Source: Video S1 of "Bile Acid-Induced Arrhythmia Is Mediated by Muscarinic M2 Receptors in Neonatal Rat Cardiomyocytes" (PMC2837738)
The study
The authors use cultured ventricular heart muscle cells from 1-2 day old rats as an in-vitro model of the fetal heart, and ask how the bile acid taurocholate (TC), which is raised in the blood in cholestasis of pregnancy, acts on these cells.

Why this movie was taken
It is the representative calcium recording of a small, isolated, spontaneously beating cluster (at most about 100 x 100 µm, 3 days in culture), before and after TC. Cells are loaded with Fluo-4 AM, a dye that is brighter when intracellular calcium rises; the fluorescence appears in grey. Recordings were made at 36°C with a fast camera (20x objective, 5 µm spatial and 1 ms temporal resolution), 4 s each, before and after 20 min of superfusion with 0.2 mmol/L TC. Blue text cards introduce sections; the first reads "Cluster of Neonatal Rat Ventricular Myocyte: CONTROL". It is unsure whether this means before TC or untransfected cells. No clock or scale bar is visible in the frames seen; playback speed is not stated.

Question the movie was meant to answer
How do calcium signals across the cluster compare, in timing and brightness, before and after TC?

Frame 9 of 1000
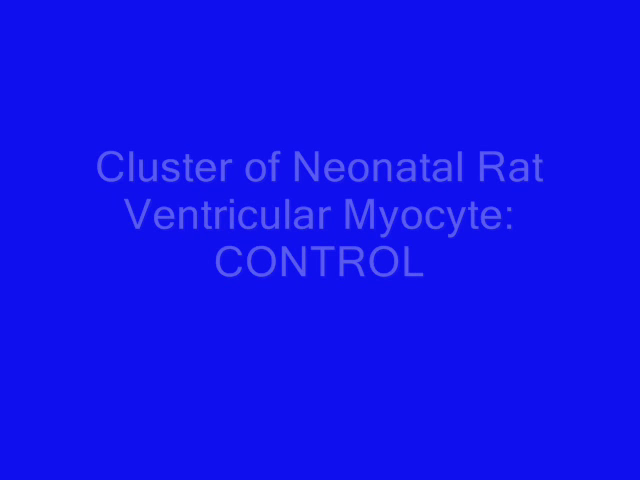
The system is a small island of neonatal rat ventricular myocytes that beats without outside pacing. In such cultures, one or a few cells typically depolarize spontaneously, and gap junctions pass the current to their neighbours, so the cluster fires almost as one. Each action potential opens L-type calcium channels; the entering calcium triggers ryanodine receptors to release more from the sarcoplasmic reticulum, and the rise activates the myofilaments. SERCA and the sodium-calcium exchanger then clear the calcium and the cells relax. In neonatal cells the reticulum and T-tubules are immature, so entry across the surface membrane carries more of the load than in adults. Fluo-4 should report each beat as a brightening and slower fading, shared across the cluster if coupling and calcium handling are intact.

The experiment asks whether taurocholate disturbs this shared rhythm, the size of the transients, or both, as a model for the fetal heart in cholestasis of pregnancy.

The state of the cells cannot be judged yet, because only the card announcing "CONTROL" is showing. It probably introduces the cluster before taurocholate, which would make the coming recording the baseline for timing and brightness, though the card alone does not settle this.

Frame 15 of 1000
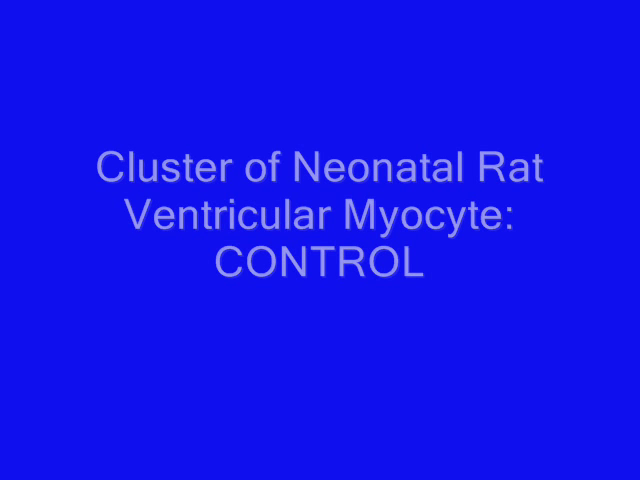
The myocytes are still out of view: the "CONTROL" title card is only fading in, so this interval carries no calcium signal and says nothing about the cluster's rate, synchrony or transient size. The brightening here belongs to the lettering and must not be read as a Fluo-4 rise.

When the cells appear, the useful baseline will be whether all of them brighten within the same beat, whether the intervals between beats are regular, and whether each cell returns to a low resting level before the next beat. Those three features would report, respectively, electrical coupling through gap junctions, stability of the spontaneous pacemaking cells, and calcium removal by SERCA and the sodium-calcium exchanger. Any effect of taurocholate has to be judged against them.

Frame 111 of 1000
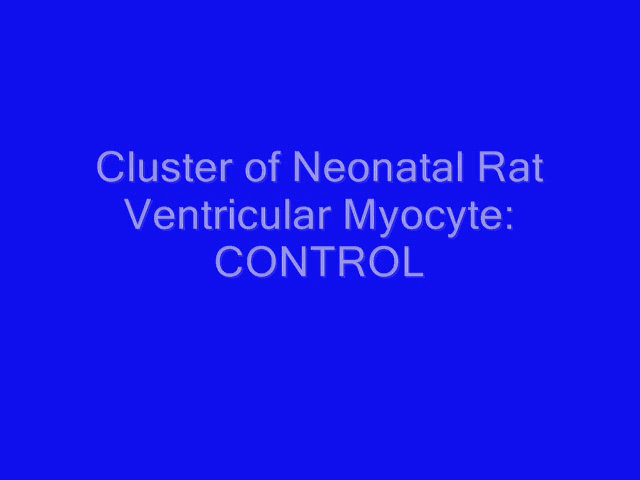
The myocytes have still not appeared. The "CONTROL" card reached full strength and is now fading, so the interval holds no Fluo-4 signal and adds nothing about rate, coupling or calcium handling.

The cluster's size does set an expectation for the recording to come. In well-coupled neonatal rat ventricular cultures, the action potential typically travels at some tenths of a metre per second, so it would cross 100 µm in under a millisecond, faster than the camera's 1 ms resolution. Healthy cells should therefore seem to brighten together. A visible lag between neighbours would suggest poor gap-junction coupling, separate pacemaking cells, or slow calcium waves spreading by release from the reticulum, which in heart cells move only about 100 µm per second.

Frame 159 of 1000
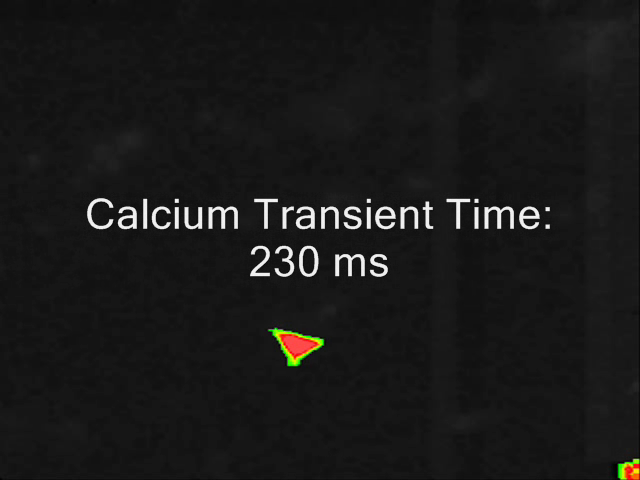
The myocytes come into view as faint bodies on a dark field, and one site then starts what is probably a beat. It is a pinpoint at frame 157 and a full patch with a high core by 159, lying over a faint grey body, as expected if calcium entry and reticulum release raise cytosolic calcium together. The grey picture itself does not change while signal comes and goes over it, so it seems to be a still background: it locates cells but does not report their resting calcium. The patch's graded, sharp-edged overlay suggests a thresholded map, so its edge marks where the signal passes a cutoff, and a drawn marker cannot be fully excluded.

A small patch in the corner of the field flashes on and off at 133, 137 and 151 and is on again from 157. It fills a blank block with no cell pattern behind it and shows no rise and decay of its own, so it is probably an artefact and says nothing about conduction.

The caption gives a transient time of 230 ms, presumably the rise and decay of one control beat. That is the authors' measurement; these frames do not yet show the decay or a second beat.

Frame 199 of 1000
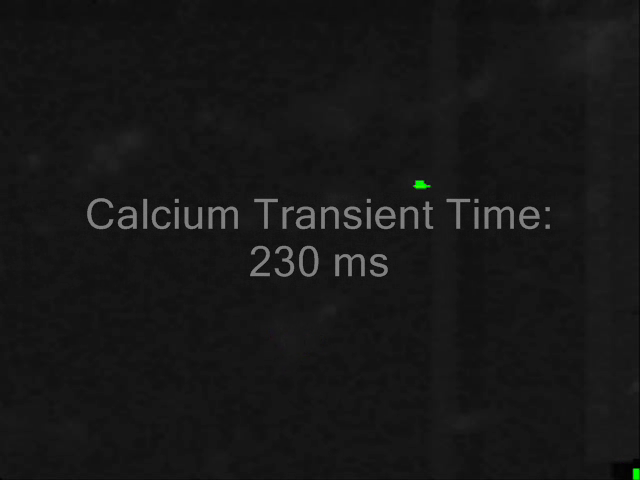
The myocyte patch is now clearing its calcium. The region above cutoff shrinks inward, its high-signal core goes almost last, and by frame 193 nothing remains above threshold there, about 34 frames after it switched on. This is probably SERCA refilling the reticulum while the sodium-calcium exchanger extrudes calcium. The dimmer margins fall below the cutoff first, so the shrinking outline need not mean that calcium is retreating across the cell. A switch-on followed by this more gradual, graded decline fits a calcium transient and makes a drawn marker unlikely. If the 230 ms covers this event, playback is probably slowed.

The corner patch goes off, returns around 185 and goes off again while the main patch declines smoothly, which again fits an artefact.

A tiny, lowest-level spot has just appeared well away from the first patch. It could be another cell starting to rise or noise, so it does not yet show asynchrony.

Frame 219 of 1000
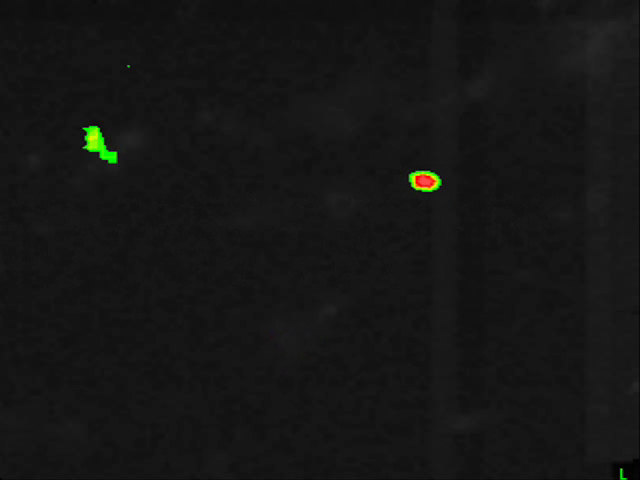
A second site in the culture now goes through its own calcium rise, after the first patch had fallen below cutoff. The tiny spot flagged earlier was therefore unlikely to be noise. It reaches the highest level within about three frames, is broadest around frame 209, then contracts but keeps a high core to the end. The fast onset fits calcium entry triggering reticulum release, and the slower contraction fits the start of removal by SERCA and sodium-calcium exchange.

Meanwhile another irregular area, far from this spot, has just crossed the cutoff at low to middle level. No signal crosses the gap, so a travelling calcium wave is not supported. Different sites being active at different times could mean weakly coupled cells with separate pacemakers, but a threshold that hides dimmer transients could produce the same pattern. Baseline synchrony remains unproven.

The patch at the field's edge keeps flickering and changing shape, independent of these events, which strengthens its reading as an artefact.

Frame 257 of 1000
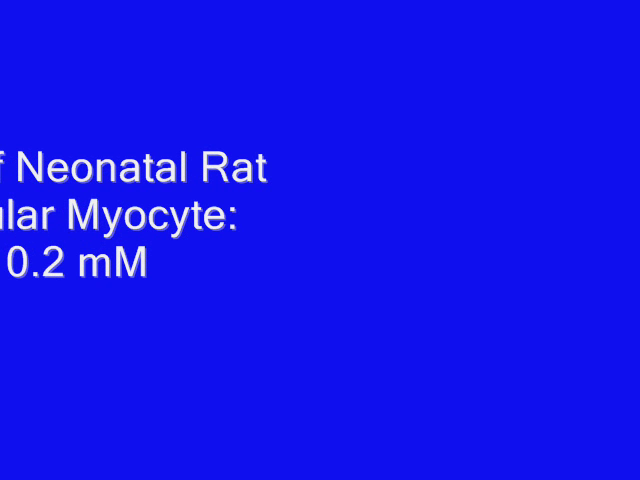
The third site now goes through most of its own calcium transient while the second finishes clearing. It climbs from low level to a broad, high core within a few frames (by 221-225), then declines more slowly, and a low-level remnant is still above the cutoff at its last view, near 249, so full clearance is not seen. That asymmetry again fits quick calcium entry and reticulum release followed by slower removal through SERCA and sodium-calcium exchange. The second site drops below cutoff by frame 232 and does not visibly rise again before the recording ends.

The two onsets are separated by about 20 frames, a large part of the second site's roughly 30-frame transient and far too long for normal conduction across a small cluster. With nothing crossing the gap, weakly coupled or unconnected cells with separate pacemakers become more likely, although thresholding may still hide dimmer activity. Too few beats are seen to judge rhythm.

The new card, partly off-screen, reads "0.2 mM", the taurocholate dose. CONTROL was therefore probably the pre-taurocholate baseline; no treated cells are visible yet.

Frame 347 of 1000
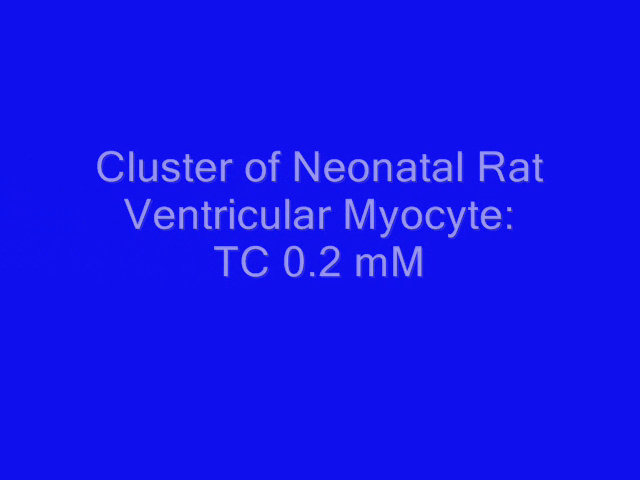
The myocytes are out of view while the card "TC 0.2 mM" is shown and starts to fade, so there is no Fluo-4 signal and no response to read yet. The full wording confirms that the next section is the taurocholate recording, and strengthens the reading of CONTROL as the untreated baseline. According to the background, the cells will have had 20 min of exposure, so the movie will show an established state and not the onset of the effect.

In other work, taurocholate reduced L-type and T-type calcium current in neonatal rat ventricular myocytes and slowed ventricular conduction in newborn rat hearts by about 39%; enhanced sodium-calcium exchanger current has also been reported in cardiomyocytes (all in PMC5608194). Less entry would probably make transients smaller, exchanger current could trigger extra beats, and slower conduction could leave sites firing separately. Because control sites already appeared active at different times, asynchrony alone would not prove a taurocholate effect, and some dimming could come from dye loss over 20 min.

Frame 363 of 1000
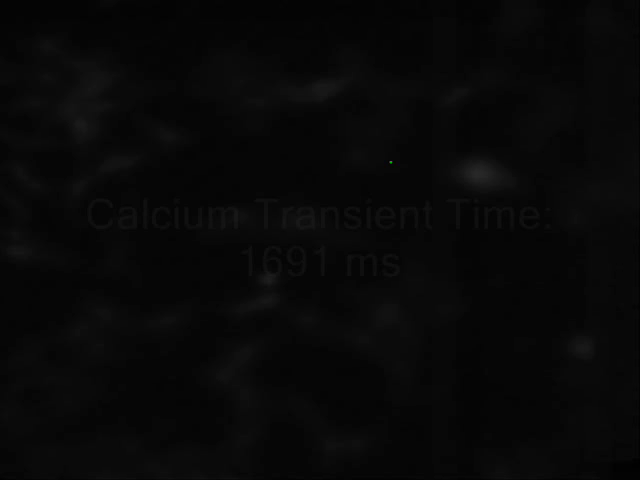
The taurocholate-treated myocytes now come into view with no site in a visible beat: just one pinpoint is above the cutoff. The grey picture shows a faint pattern of strands and a few rounder, slightly brighter bodies, but the control background was a still image and this one is probably the same kind, so it cannot tell whether resting calcium is low or raised. The pattern does not match control's, so this is probably a different field or cluster, and cell-by-cell comparison before and after taurocholate is not possible. The pinpoint could be a rise beginning, as a similar spot was in control, or noise.

The caption gives a transient time of 1691 ms, about seven times the control's 230 ms. If it is the duration of one transient, removal or repolarization is probably much slowed. Because control sites fired in sequence, it could instead measure how long activity takes to pass through the cluster, which would point to poorer coupling. My earlier reading of 230 ms as one beat's rise and decay is therefore less certain. No treated transient has yet been seen.

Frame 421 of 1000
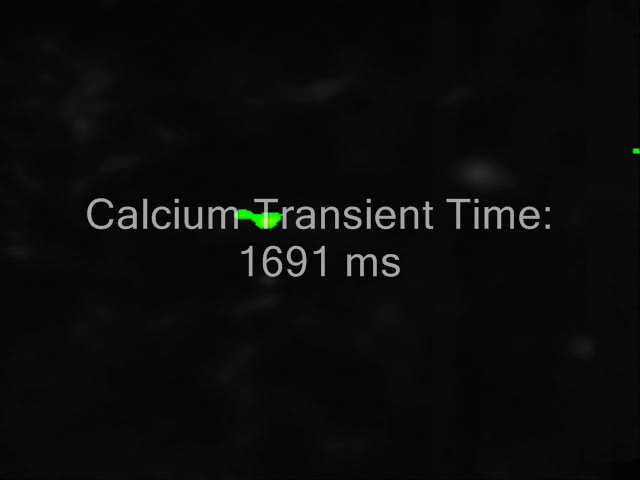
One small group of treated myocytes now goes through a calcium rise that shifts sideways, unlike the control sites, which rose and fell in place. The site crosses the cutoff at frame 377, holds a high core around 395-401 and loses it by 403. An adjacent core appears at 407-409 and the last low-level remnant is gone by 417. At 419 a new low-level patch starts just beside that remnant and has become elongated by the current frame, so a fresh rise is beginning further along. This orderly shift could be a slow calcium wave, with released calcium triggering neighbouring ryanodine receptors, or delayed firing of poorly coupled neighbours. Thresholding, and lettering over the sites, cannot separate these.

The first climb takes almost 20 frames, against two or three for control's second site, as a weaker L-type trigger might cause, though playback may differ. The grey background is identical from frame to frame, so it cannot show whether surrounding cells take part; the overlay shows no cluster-wide beat. Slow passage would lengthen total activity, making 1691 ms a little more plausible as a spread time.

The earlier pinpoint only blinked without growing, so it was probably noise.

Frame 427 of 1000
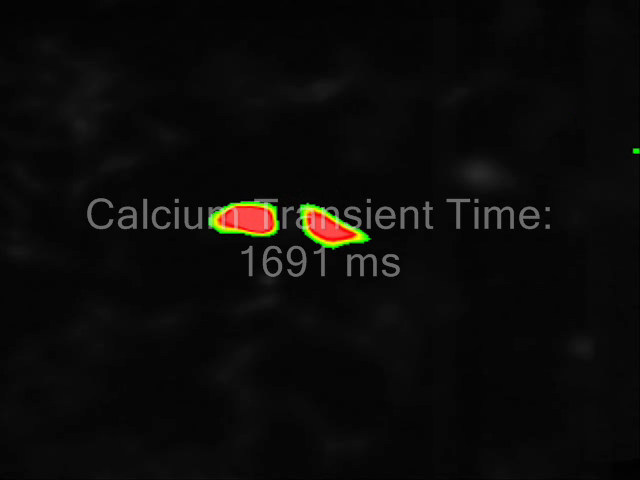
Two neighbouring groups of treated myocytes now release calcium almost together. The low-level patch that had just started beside the earlier shifting site is the first group's rise: it develops a high core by frame 423 and broadens by 424. A second group then appears across a silent gap, some four to six frames after the first began, and reaches the highest level by the current frame, while the first stays high.

The second group crosses the cutoff along its whole length, with its stronger part away from the first, so a calcium front creeping across from its neighbour is unlikely. Electrical triggering through weak gap-junction coupling, with a short delay, fits better, though separate pacemakers or a hidden dimmer link remain possible. The first group did start where the earlier local rise ended, so that rise may have led into it.

Both climbs take only a few frames, much like control's second site, which weakens my suggestion that taurocholate slows the upstroke. Neither has begun to decay, so slowed removal is untested.

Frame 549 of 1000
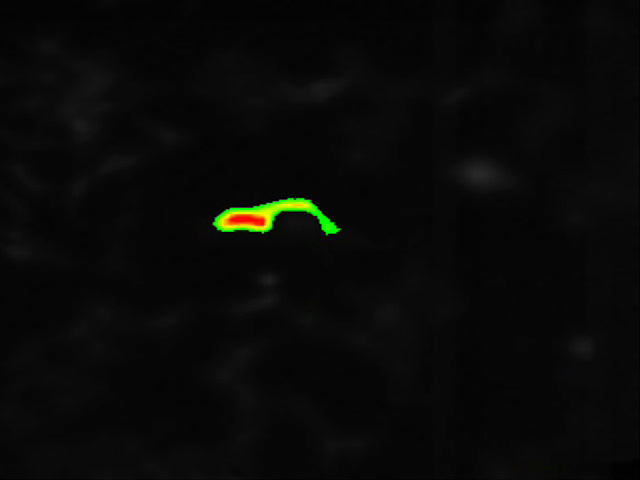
The two treated myocyte groups now hold their calcium high and clear it only slowly. They are near their broadest from about 435 to 460 and contract gradually after that. The second group loses its high core by 529, while the first keeps one to the end. They have stayed above the cutoff for over 120 frames, against roughly 30-34 for the control sites seen to clear. If playback and cutoff match, this favours 1691 ms as the duration of one transient, so my lean toward a spread time now looks weaker.

Delayed repolarization, inward exchanger current, or slower removal by SERCA and the exchanger could each prolong calcium this way; calcium signal alone cannot separate them.

A strand joins the groups from 461 to 499, reaching the highest level in part, then drops out and returns at 543 while both decline. It lies where the first small treated rise appeared, so it is probably the same cell or process active again and not just overlay flicker. That makes it a plausible link between the groups, but it was silent while they rose, so passage through it is not shown. Two low-level spots near the edge of the field (about 477-517) never strengthen; they may be weak local activity or artefact.

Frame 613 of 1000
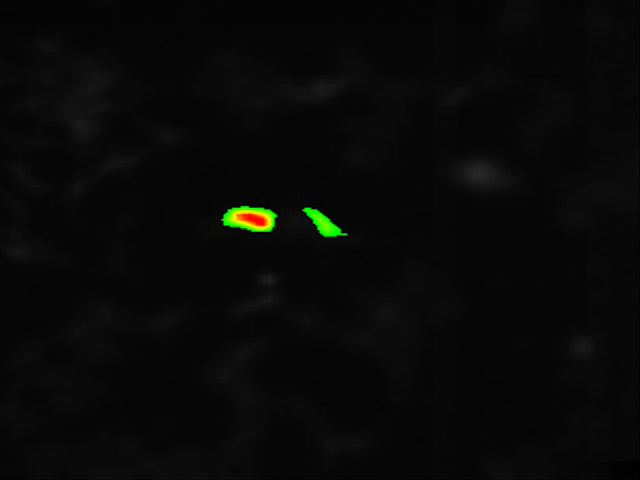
The two treated myocyte groups stay loaded with calcium, and instead of finishing their decline they rise again. The joining strand breaks from the first group by 567, and its signal draws into the near end of the second, which reaches the highest level at about 577-583 while the first is still fading; both are low by 592. From about 603 the first group strengthens steadily and regains a broad high core by the current frame, and over the last frames the second spreads again at the lowest level. Neither drops below the cutoff, so calcium removal is incomplete before each new rise, and my earlier picture of one slow clearance was too simple.

Renewed L-type entry during delayed repolarization, or spontaneous release from an overloaded reticulum, could cause this. The 577-583 peak is local, but the latest rise is shared, so the groups may still be coupled. Its steady build-up over about ten frames makes overlay flicker unlikely.

The groups have now been above the cutoff for about 190 frames. If 230 ms corresponds to the 30-34 frames of a control site, 1691 ms would be about 220-250 frames, so it could cover one such prolonged episode with its renewed releases.

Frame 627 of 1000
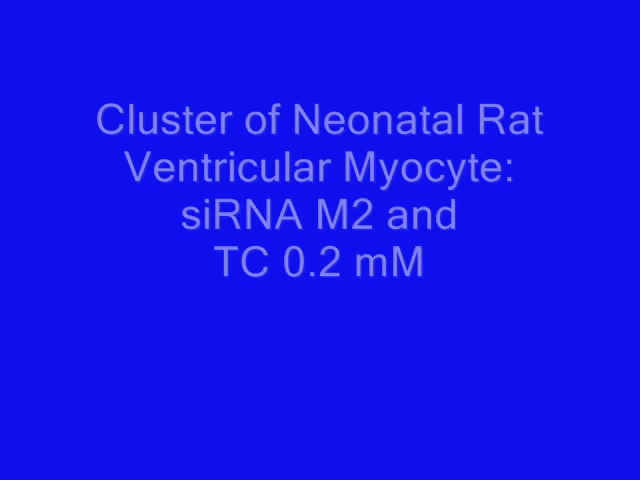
The treated myocytes leave view with calcium still raised: at their last view one group has a high core and the other remains above the cutoff, so full clearance after taurocholate has not been seen and 1691 ms cannot be matched to one complete event.

The new card, "siRNA M2 and TC 0.2 mM", announces cells in which M2, presumably the muscarinic M2 receptor, is knocked down before the same dose. In other work this Gi-coupled receptor lowers cAMP and PKA activity; less phosphorylation of phospholamban would slow SERCA, and L-type current would fall. Some bile acids bind muscarinic receptors. That could fit the slow calcium decline, although potassium-channel opening through M2 should shorten action potentials.

If M2 mediates the effect, the knockdown cells should return to brief transients that clear fully. Persistent prolonged calcium would suggest another route or incomplete knockdown. A different cluster or transfection itself could also matter.

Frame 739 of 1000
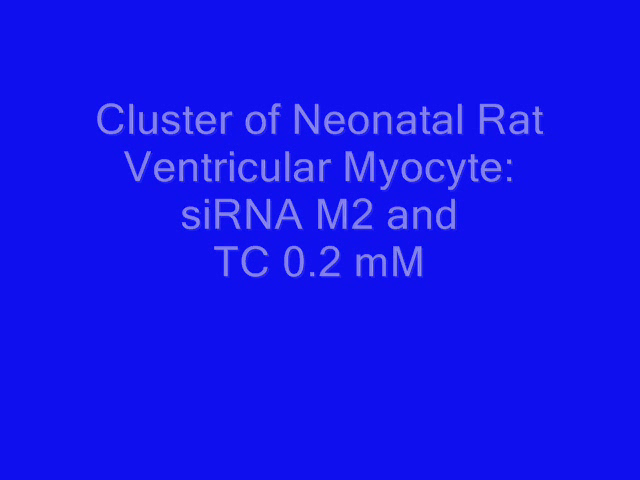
The myocytes stay out of view while the "siRNA M2 and TC 0.2 mM" card reaches full strength and starts to fade, so there is no Fluo-4 signal and no evidence yet on whether losing M2 protects them.

The design limits what the next section can show. siRNA destroys the receptor's mRNA, but receptor protein already in the membrane must turn over, which usually takes a day or more. These cells were therefore almost certainly transfected beforehand and form a different cluster from the one just seen. In a culture only about three days old, some M2 would probably remain. The CONTROL cluster may thus have been both untransfected and untreated.

No knockdown cluster without taurocholate, and no scrambled-siRNA cluster, has been shown so far. Brief transients that clear fully would support a role for M2, but differences between clusters in pacing, coupling or reticulum maturity could mimic rescue.

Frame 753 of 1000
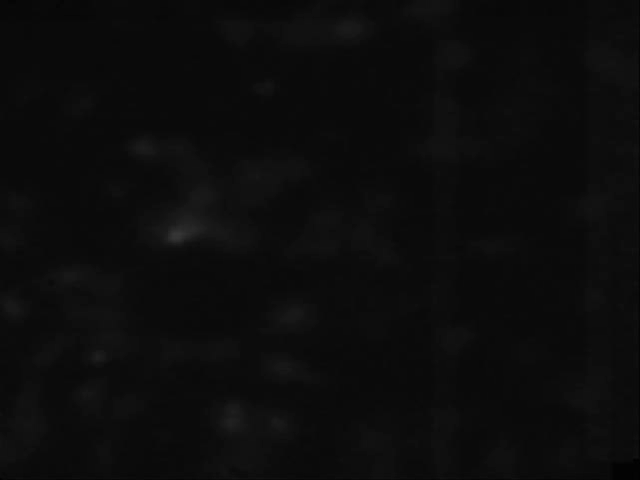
The M2-knockdown myocytes, now under taurocholate, come into view without any site above the calcium cutoff, so no beat is visible. The grey picture shows only scattered, faint rounded bodies and one brighter, tapered body with dimmer extensions, probably a spread cell or a few touching cells. As in the earlier sections this is probably a still background, so it does not report whether SERCA and the sodium-calcium exchanger are holding resting calcium down. Its pattern matches neither earlier section, as expected if these cells were transfected beforehand and form a separate cluster.

The brighter body could hold more calcium, but it could equally be thicker or have taken up more dye, because Fluo-4 is not ratiometric.

The treated cluster also looked nearly silent when it first appeared, before its prolonged activity, so this quiet start is not evidence of rescue. The informative test is whether the next rise clears fully before another begins. No transient time is given yet.

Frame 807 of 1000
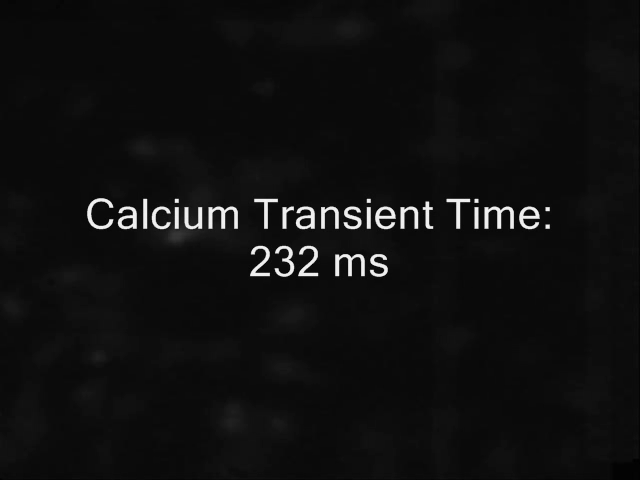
The M2-knockdown myocytes remain below the calcium cutoff, so no beat is visible, but the caption now gives their transient time under taurocholate as 232 ms, almost the control's 230 ms and far below 1691 ms without knockdown. As the authors' measurement, this suggests that taurocholate needs M2 to prolong calcium. Without the receptor's Gi signal, cAMP and PKA would probably stay high enough to keep SERCA clearing calcium promptly. Near-complete rescue would also mean that any remaining M2 is too little to matter, though a difference between clusters is not excluded.

The grey picture of the tapered body and its rounder neighbours does not change over the interval, which confirms that it is a still background. Only the overlay can report activity here, and it stays empty.

If playback and cutoff match control, active sites should last roughly 30-40 frames and clear fully.

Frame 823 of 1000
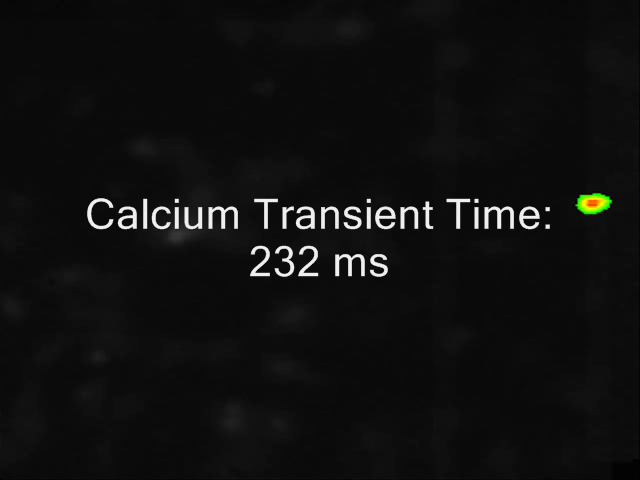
The M2-knockdown myocytes under taurocholate now produce their first calcium rise, at a single small site. It is a uniform low-level patch by frame 820, and three frames later it has spread outward on all sides around a high core. Growth in place with a graded centre fits calcium entry through L-type channels triggering release from the reticulum. It argues against a wave arriving from elsewhere, though part of the broadening is simply dimmer margins crossing the cutoff.

The upstroke takes only a few frames, as at control's second site and the two treated groups, so it does not discriminate between conditions. Whatever taurocholate does through M2 should show in the decay, which has not begun.

The active site lies over a modestly bright part of the still background, so it is probably a dye-loaded cell, while the much brighter tapered body never crosses the cutoff. Brightness in the background therefore does not predict which cells are active and more likely reflects thickness or dye loading. No other site joins in, so this is not yet a cluster-wide beat.

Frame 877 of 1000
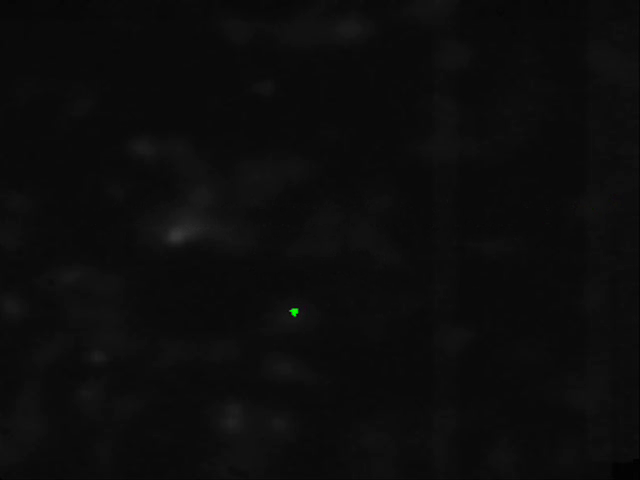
The first M2-knockdown site completes a brief calcium transient despite taurocholate and clears below the cutoff. It is broadest around frame 832, contracts through 841 and 850, keeps only a low-level remnant at 859 and is gone by 868. That is roughly 46 frames, a little longer than control's 30-34 but far shorter than the groups treated without knockdown, which stayed above cutoff for at least 190 frames and were never seen to clear. Prompt removal by SERCA and the exchanger, with timely repolarization, would explain this and agrees with the 232 ms caption. One small site in a different cluster remains limited evidence, and weaker signal would also leave the cutoff sooner.

As this site fades, a low-level spot appears far away beside a rounded body at about 863. It broadens until 869, then shrinks to a pinpoint by the current frame. That gradual growth and decline at one place fits a weak local transient better than noise, though it never rises above the lowest level.

